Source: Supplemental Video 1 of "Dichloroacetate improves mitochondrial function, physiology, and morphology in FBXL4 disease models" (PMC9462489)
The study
The authors use C. elegans, zebrafish larvae and human fibroblasts with mutations in FBXL4 (fbxl-1 in the worm), a gene linked to an inherited mitochondrial disease, to study the disease and test candidate drugs. In worms, they measure growth, fecundity, feeding movements, locomotion and mitochondrial biochemistry.

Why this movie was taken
It illustrates the method used to count pharyngeal pumping, the feeding movement by which worms take in E. coli. It shows one untreated wild-type worm on day 1 of adulthood, alive under a dissecting stereomicroscope. The diaphragm is slid so that light falls obliquely on the worm, giving a high-contrast greyscale image. There is no fluorescent marker. According to the paper, the grinder, in the terminal bulb of the pharynx in the head, appears as a bright spot with this lighting; its contractions are counted by eye. Single panel, with no printed labels, clock or scale bar in the frames seen; frame interval and scale are not stated, and many frames of the file are repeats.

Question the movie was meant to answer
What can be seen of the grinder and its movements in a living worm under oblique light, and can they be followed over time?

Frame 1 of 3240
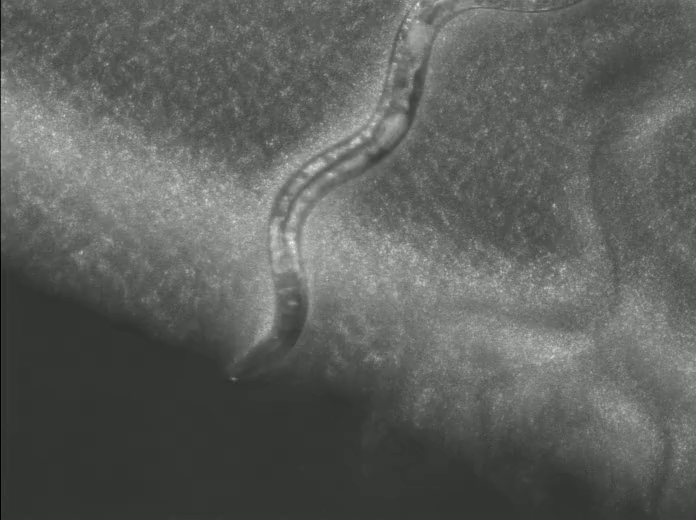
The worm feeds with its pharynx, a muscular tube in the head whose corpus and isthmus lead to the terminal bulb. From other work, each pump is a near-synchronous contraction of the corpus, anterior isthmus and terminal bulb. The corpus opens to suck in bacteria and fluid, while bulb muscle rotates the cuticle-lined plates of the grinder to crush cells arriving from earlier pumps. Relaxation expels fluid and traps bacteria, and slower isthmus peristalsis carries them back to the grinder. The muscle is myogenic, but MC neurons drive fast pumping, and well-fed adults on food typically pump about four times a second. Counting grinder strokes therefore gives a readout of neuromuscular function that mitochondrial disease might impair.

Here the wild-type adult lies stretched in a shallow body bend, its thin tail over the bacterial lawn and its head at the lawn's edge, with the nose reaching toward bare agar. The pharynx forms the darker anterior segment, ending abruptly where the granule-rich intestine begins and scatters light on either side of a dark line, probably the lumen. Just ahead of that junction, the grinder stands out as a small bright spot in the terminal bulb. One frame cannot show whether it is pumping.

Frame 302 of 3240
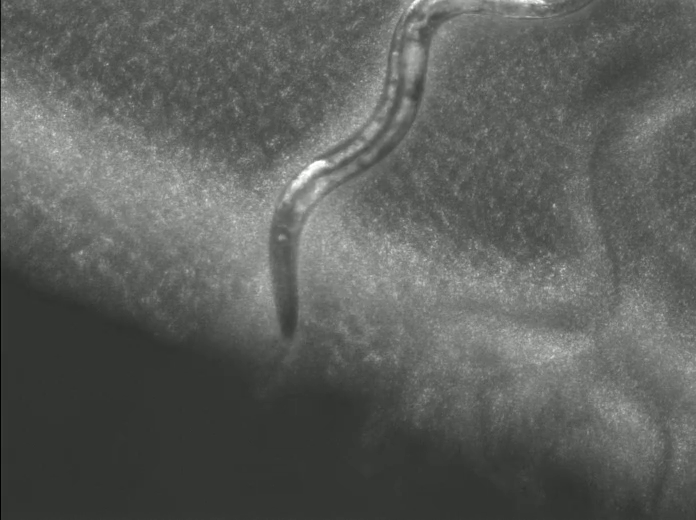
The worm probes beyond the food with its head, then reverses back onto the lawn. At first the gut hardly moves while the nose swings out of its sideways bend and reaches onto bare agar; the grinder shifts nose-ward from the gut by roughly half a body width, so the head end is stretching as it probes. Late in the interval the whole animal slides backward: the pharynx–intestine junction travels tailward into the next bend, while the bends stay nearly fixed on the agar, so each segment follows the one behind it. From other work, AVA command interneurons and A-type motor neurons drive reversals through body-wall muscle, and a reversal is the commonest response after the head pokes out of a lawn [PMC10752585]. Loss of food contact is a likely trigger, though a spontaneous reversal fits too.

The grinder can be followed as a bright spot almost throughout. During the probe it switches between a compact bright form and a flatter, dimmer one, sometimes jumping along the body axis, while the front of the gut stays nearly still. Such brief, reversible changes fit grinder strokes better than slow posture change, although the pharynx is stretching at the same time. The anterior gut's brightening probably reflects its new angle to the oblique light.

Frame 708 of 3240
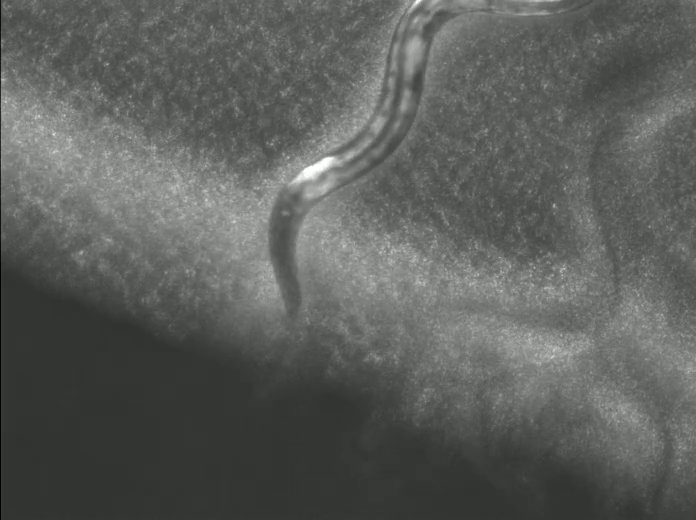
The worm completes its retreat, creeps forward again, then backs up a second time. Its bends stay nearly fixed on the agar while the pharynx–intestine junction slides tailward, pauses, returns toward the lawn edge and withdraws. From other work, forward crawling uses AVB interneurons and B-type motor neurons, so circuit control probably switches from backward to forward and back. During the advance, the nose swings to one side and then the other, as in foraging, where head muscles steer the path. The second reversal seems to start with the nose still in the lawn's thin margin, so complete loss of food is not needed to explain it; thinning food or spontaneous switching remain possible.

At the deepest retreat, with gut and bulb almost still, the grinder comes and goes within the terminal bulb: a bright, sometimes paired point just ahead of the bulb's dark rear, then almost nothing, then bright again. Slow posture change would not produce this, so the plates are probably moving and the worm probably still pumping during the pause. In the advance the spot alternates between compact and diffuse forms, but travel and body roll contribute there.

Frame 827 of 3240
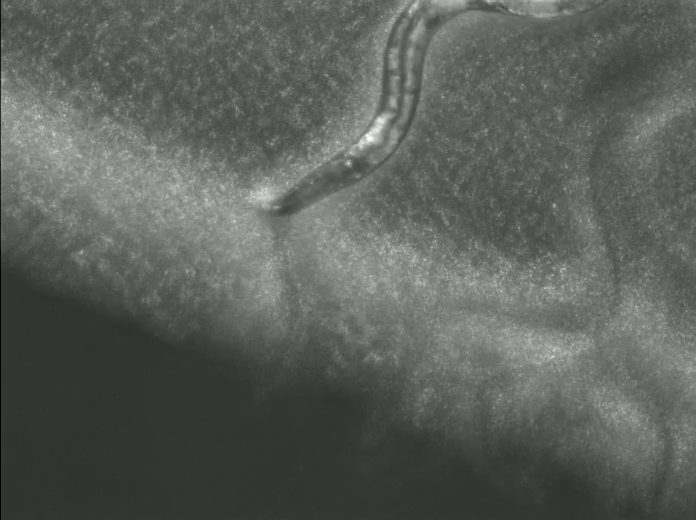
The worm backs farther into the lawn, then begins to redirect its head. The nose withdraws along the path it had taken, leaving a furrow through the bacteria, while the bends stay nearly fixed on the agar. Retreat is quickest early, almost pauses midway, then resumes more slowly. Finally the nose swings out of the furrow toward the side, and a bright patch appears beside it, probably bacteria or fluid pushed up by the head. The head's straightening into the next bend is mostly retracing, but this swing departs from the old path, suggesting active bending by head muscles. In other work, RMD and SMD motor neurons shape such bends, and reversals often lead into a new heading; no turn is complete here.

Several specks now appear around the terminal bulb, making the grinder harder to identify until a distinct spot emerges within the dark bulb just ahead of the intestine. Its changing appearance permits pumping but does not demonstrate it.

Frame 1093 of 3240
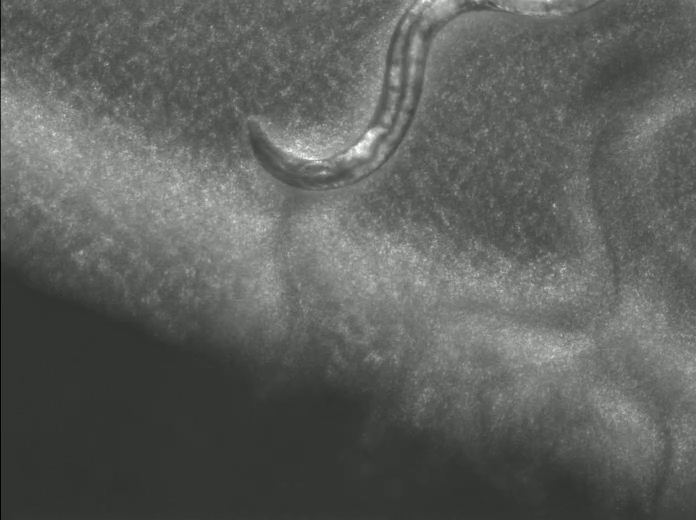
The worm ends its retreat and redirects forward movement into the lawn through a series of head swings. Its pharynx–intestine junction first creeps forward, slips tailward again, then advances as the head curls. The nose leaves the old furrow, swings partly back, then hooks sharply toward the lawn interior. That hook reopens, leaving the nose stretched outward over fresh lawn while the junction stands almost still, and only then does a second hook form as the body starts to advance again. Head muscles on the two sides are probably contracting in turn, which is active steering rather than retracing, and most of the forward travel comes with the inward bends. In other work, such head bends set the path the body follows, but avoidance of the edge remains a guess. The bright lawn along the inner curve fits bacteria or fluid displaced by the head.

Early on, a spot in the terminal bulb brightens and dims several times, more than the other specks beside it, which suggests grinder movement. In the tight bends it becomes an elongated, eye-like outline just ahead of the gut, where bending and probable roll also change its view, so strokes cannot be counted.

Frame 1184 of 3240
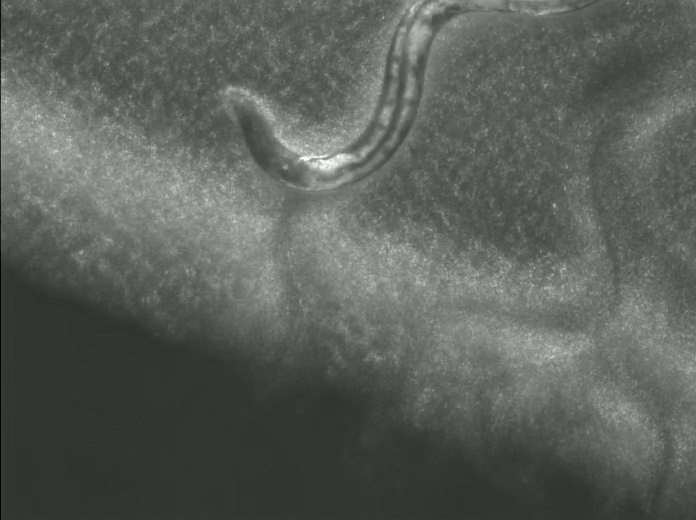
The worm continues its side-to-side head swings and then crawls forward toward the lawn interior. The hook first opens, with the nose swinging outward while the pharynx–intestine junction barely moves, then closes again, so head muscles on the two sides probably alternate in contraction. The junction and terminal bulb then slide nose-ward along the nearly fixed curve, fastest late, while the nose starts a bend in the opposite direction. This fits renewed forward drive, with head bends setting the path that the neck and body follow. The bright fringe growing around the nose is probably bacteria and fluid pushed aside as it enters fresh lawn.

The grinder keeps its eye-like outline through much of the head sweep, then becomes a small spot in the dark bulb as the bulb moves around the bend. That timing favours a changed view, although pumping could contribute; strokes are not separable here.

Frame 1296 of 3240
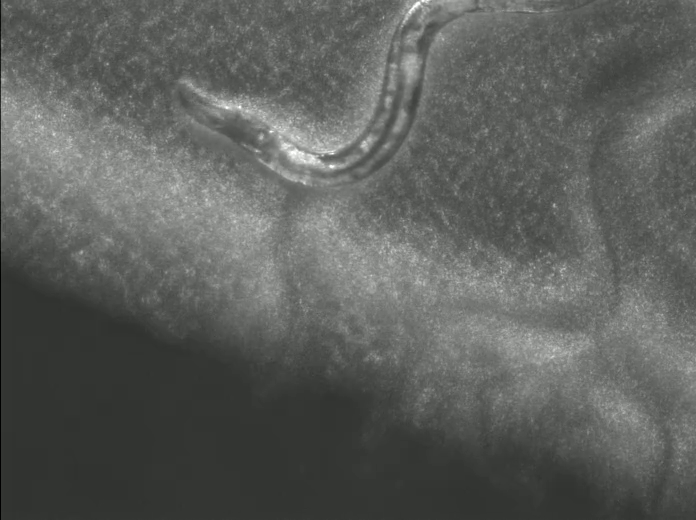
The worm crawls a little farther into the lawn, then nearly stops while its head keeps foraging. Early on, the pharynx-intestine junction slides nose-ward out of the bend and the pharynx straightens behind the nose; later the terminal bulb hardly moves. The nose meanwhile swings toward the lawn-edge side, back inward, outward again, and finally inward. Head muscles therefore keep alternating after body propulsion fades, probably because forward drive to the body wall has weakened. In other work, worms on food often slow or pause while feeding, but these frames do not show whether this one is swallowing.

Paired bright lines appear along the anterior pharynx when the nose bends outward and fade when it swings back, so a changed light angle on the lumen lining or head cuticle is likelier than corpus opening. With the bulb nearly still, the grinder can be followed as a distinct spot that becomes rounder and larger at the end. Plate movement is plausible, though head roll remains possible and no full stroke is resolved.

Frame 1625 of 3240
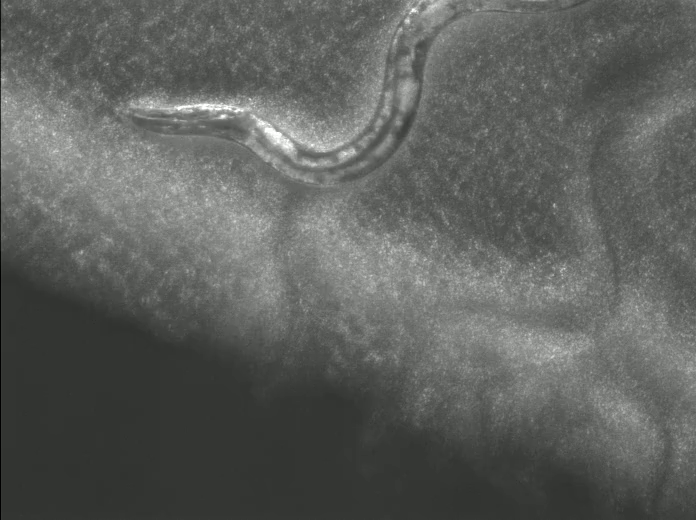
The worm creeps forward, stops for a long spell and starts to creep again, while its head goes on swinging. The nose repeatedly bends toward the lawn-edge side, arching the pharynx, and each time reopens to a straighter or slightly outward posture, ending almost straight. Muscles on the edge-facing side of the head probably contract and relax in turn with the opposing side. The pharynx-intestine junction moves nose-ward during the first swings, then stays nearly still through further swings, and advances slightly near the end. Forward drive to the body wall was therefore weak and intermittent while head steering continued. In other work, such low speed with frequent reorientation is typical of dwelling on food [PMC10752585], but swallowing is not visible.

The lines along the head shift as it bends and straightens, and several parallel ones appear. Light angle on the cuticle or lumen lining fits better than sustained corpus opening, since a pump would be brief. The grinder spot is clear at first, then becomes hard to tell from specks near the bulb's inward-facing margin, one of which stays visible. Head posture or roll could hide it, so its loss does not mean that pumping stopped.

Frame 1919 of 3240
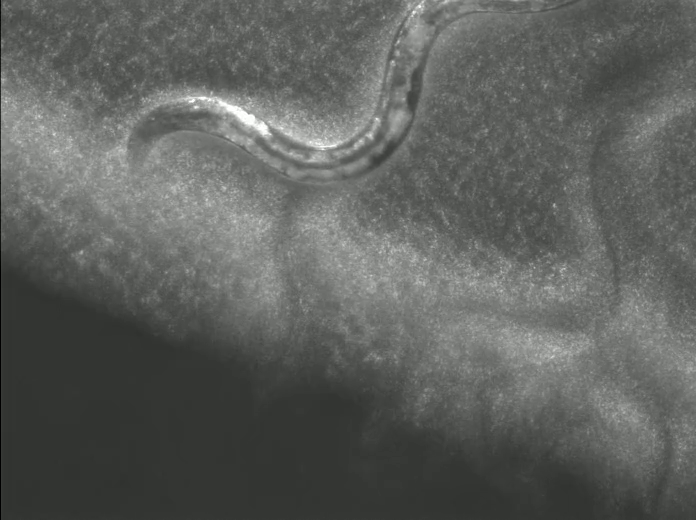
The worm keeps foraging with its head while its body creeps forward, then holds a bend toward the lawn's brighter, probably thicker margin. The nose bends edgeward, straightens and bends again early on. It then keeps much the same arch through the middle of the interval before deepening into a hook. Muscles on the edge-facing side probably contract briefly, yield to the opposing side, then stay active longer, as in steering rather than simple alternation. The anterior gut slides nose-ward while the head is swinging, stays still while the arch is held, and moves again as the hook deepens, so weak forward drive comes and goes with head bending. A return toward the edge is possible, but the midbody has not yet turned.

The head tip dims at the end, probably as it dips into or beneath bacteria, although focus could contribute. While the arch is held and the bulb is almost motionless, a spot near the bulb's interior-facing margin alternates between a compact bright point and a fainter, spread form. This is how moving grinder plates would look, though the bulb's tilted view leaves the spot's identity uncertain. Small specks elsewhere in the bulb fade in the final hook.

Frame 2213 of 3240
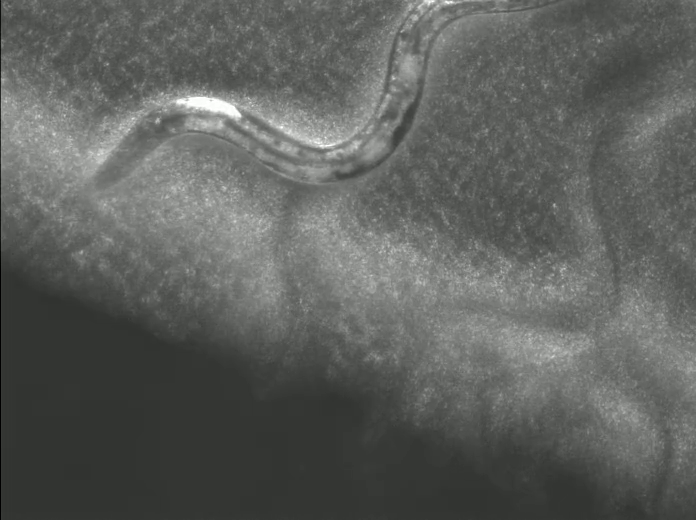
The worm creeps forward in steps along a path bent back toward the lawn edge, each step going with an edgeward head bend. The hook first unwinds with little advance of the anterior gut. The nose then bends edgeward and reopens three more times, and the gut slides nose-ward mainly during the bends and pauses while the head is extended. Edge-facing head muscles probably contract and relax repeatedly, and forward drive to the body wall seems to rise with each bend. The midbody also advances through nearly fixed bends and the anterior gut moves into the bend behind the head, so the body is starting to follow the heading set by the head. This strengthens the earlier suggestion of a return toward the edge, although the trigger is unknown.

The lines along the head fade as it enters the brighter lawn margin, probably because bacteria cover it or it leaves focus. Late in the interval the grinder returns as a compact spot in the dark bulb just ahead of the gut. It switches on and off from one sampled moment to the next while the nearby bulb changes little, so the terminal bulb is probably pumping as the worm dwells.

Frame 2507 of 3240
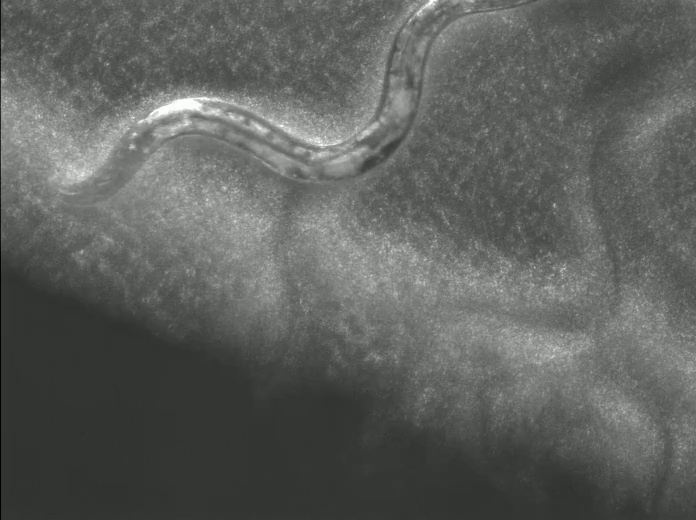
The worm dwells almost in place with its grinder working, then resumes forward crawling along the lawn's brighter margin. For more than half the interval the anterior gut does not shift while the nose bends edgeward and reopens several times, ending in a deeper hook. As the nose swings back outward, the gut starts to creep nose-ward, and it moves faster as the head dips again and finally extends with its tip curved outward. Head muscles thus keep alternating sides while drive to the body wall is weak, then propulsion strengthens and midbody segments slide through nearly fixed bends. The last swing points the nose along the margin rather than off it, weakening the earlier suggestion of a return to the edge. Staying on dense food fits, but the trigger is unknown.

The pause gives the movie's best view of the grinder. With the bulb almost motionless, its spot flashes bright and then dims or nearly vanishes again and again, at least 13 times, while the rest of the bulb stays steady; a fleck beside it changes less. Roll or focus would change neighbouring structures too, so these are best read as strokes of the terminal bulb. The flashes are as fast as the sampling, and the real frame interval is unknown, so they give no rate.

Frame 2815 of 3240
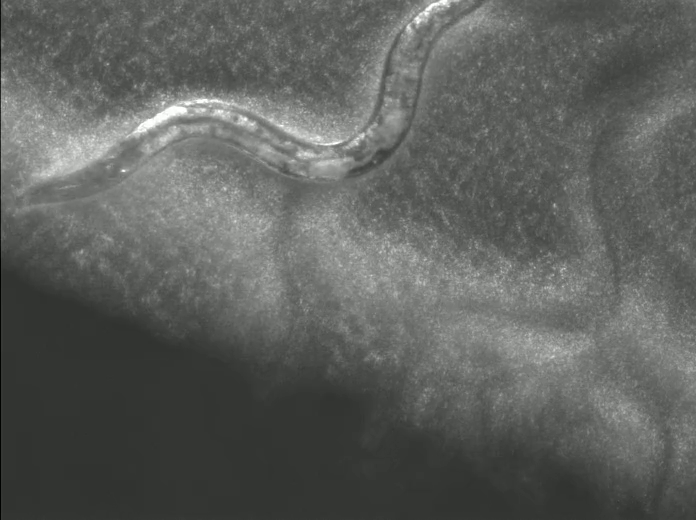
The worm surges forward only briefly, then dwells on the dense lawn margin while its head keeps foraging and its grinder keeps moving. The outward-curled nose straightens early as the anterior gut slides nose-ward. The gut then hardly moves while the nose dips toward the edge, swings outward again and straightens, so head muscles keep alternating under weak body drive. Late on, the nose reaches farther into fresh lawn with only a small advance of the gut, so most of this reach probably comes from head extension. The tail's exit from view leaves the posterior body's contribution uncertain.

The long near-pause again shows the grinder at work. Of the specks in the dark terminal bulb, the middle one alternates between a bright compact point and a faint or slanted form, about ten bright spells in all, while the ones on either side change much less and more slowly. This local change points to moving plates rather than roll of the whole head. The steady speck nearer the edge-facing side is the brightest at the end, so it is probably not the grinder. Lines in the anterior pharynx also brighten and fade, most clearly with the outward swing, which favours light angle though corpus opening is not excluded. No rate can be given, because the flicker is as fast as the sampling.

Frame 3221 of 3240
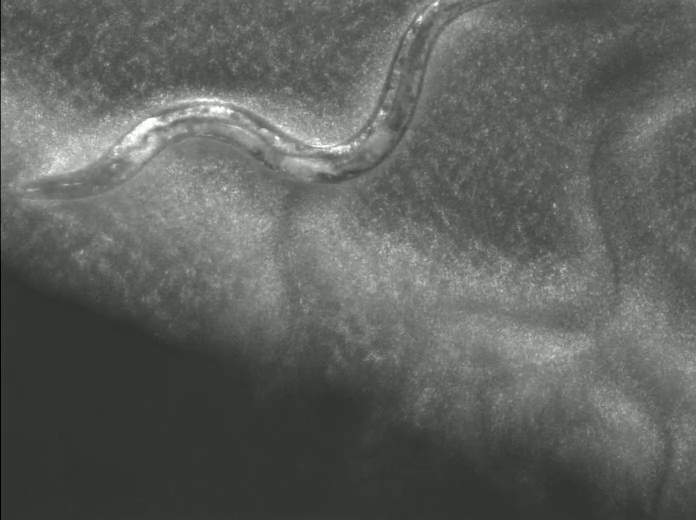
The worm makes two small backward slips, then crawls forward again along the lawn margin. A pale midbody structure and the anterior gut slip tailward, partly recover, slip again, and then advance faster toward the end, while the bends stay nearly fixed on the agar. The second slip coincides with the nose pulling back farther than the gut does, so the head probably adds its own shortening, bending or dipping into bacteria. Brief swings in the balance of backward and forward drive could explain this. Because the slips occur on food, losing the lawn is unlikely to be the trigger. In the renewed advance the head arches outward, then partly straightens, and the gut ends farther forward than before.

The grinder keeps changing through both slips. In the first, its spot flashes beside a steadier speck in the terminal bulb. After the head withdraws, it is a clear point against the dark bulb, switching between bright and faint in the near-pause while the surrounding tissue hardly changes, and it flashes again during the advance. Feeding strokes therefore probably continue while the worm changes direction. Bright lines in the anterior head during the advance still favour changing light angle.

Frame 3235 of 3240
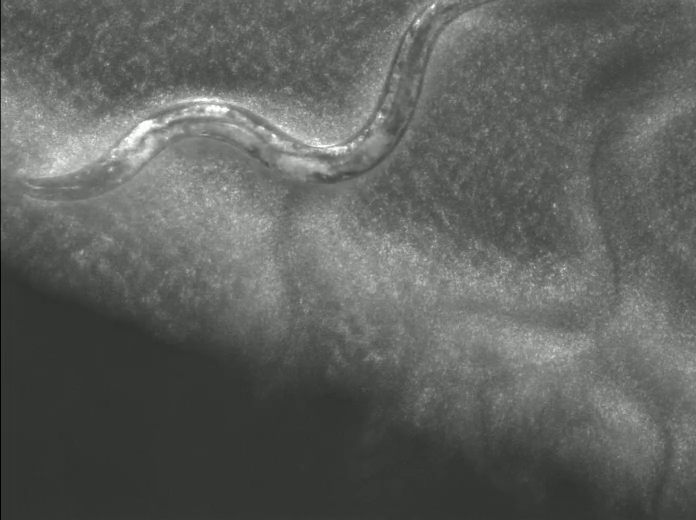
The worm keeps creeping forward through the dense lawn while its head bends further away from the lawn edge. The anterior gut and terminal bulb slide nose-ward only slightly along the nearly fixed body curve. Over the same short interval the head arches more, and the nose turns toward the lawn interior. Head muscles on the interior-facing side are probably shortening as the opposite side relaxes, continuing the foraging swing while forward drive stays weak.

The grinder is readable again as a small speck in the dark terminal bulb just ahead of the gut, with a fainter speck nearby. It starts bright, dims and brightens again as it travels with the bulb. This resembles the strokes seen in earlier pauses, but the head bends at the same time and the interval is very short, so a changed view cannot be excluded. The lines in the anterior head turn with the head, as expected for lumen lining or cuticle.

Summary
The pharynx of *C. elegans* is a rhythmic muscle pump. From other work, the corpus sucks in bacteria and the terminal-bulb grinder crushes them, while body-wall muscle separately moves the worm through food. Here this adult reached past the lawn edge with its nose (frame 1). It then reversed, advanced briefly and backed farther into the lawn (frames 302–827), its segments sliding through nearly fixed bends. It swung its head out of the old furrow, hooked and reopened it, and crawled toward the lawn interior (frames 827–1296). From about frame 1296, forward drive became weak and intermittent while head muscles kept bending the nose from side to side. The worm bent edgeward (frames 1625–2213), then settled along the bright, probably denser margin (from about frame 2507). Two small backward slips preceded renewed creeping (frames 2815–3235). During the pauses the grinder flashed repeatedly while neighbouring structures changed much less, so the terminal bulb was very probably pumping. Real durations are unknown.

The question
The movie largely answers yes. Oblique light picks out the grinder as a small bright spot in the darker terminal bulb, just ahead of the granule-rich gut, and it travels with the head. When the bulb is nearly still, the spot switches between bright and dim while the tissue around it barely changes: most clearly in frames 2213–2431, with at least 13 bright episodes, and again in about 2575–2809, 2815–2941 and 2983–3055. Roll, focus or posture would change the neighbours too, so these are best read as grinder strokes. Earlier, during head probing and the first retreat (frames 1–440), similar changes are visible but mixed with movement. The grinder is hard to separate from other specks when the head is tightly bent or rolled (about frames 1093–1180 and 1400–2100). No rate can be given: the flashes were checked at every sixth frame, about as fast as they change, and the frame interval is unknown.

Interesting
1. Grinder strokes and head swings continue while the body barely advances (frames 2213–2390, 2575–2700), yet in frames 1919–2213 forward steps coincide with edgeward head bends. Feeding, head and body-wall motor circuits may be partly independent but intermittently coupled. I am confident of the movements, less so of the cause. Calcium imaging of pharyngeal muscle, head and B-type motor neurons, with tracking, would test it.

2. The worm retreats at the lawn edge, once apparently with its nose still in thin food, and ends along the margin (frames 1–827, 2507–3235). It may sense falling bacterial density or oxygen rather than complete food loss. In other work, worms also prefer the dense lawn margin and usually reverse after poking out of it [PMC10752585]. Confidence is low: this is one worm, and it also slipped backward on food. Varying lawn thickness and oxygen, and testing sensory mutants, would help.

3. The furrow left by the retreating head persists from frame 827 to the end. The lawn probably behaves as a soft solid that refills slowly, so tracks could alter later food access or guide worms. Its persistence is clear; its effect is a guess. Compare bacterial strains differing in matrix, and track worms meeting artificial furrows.

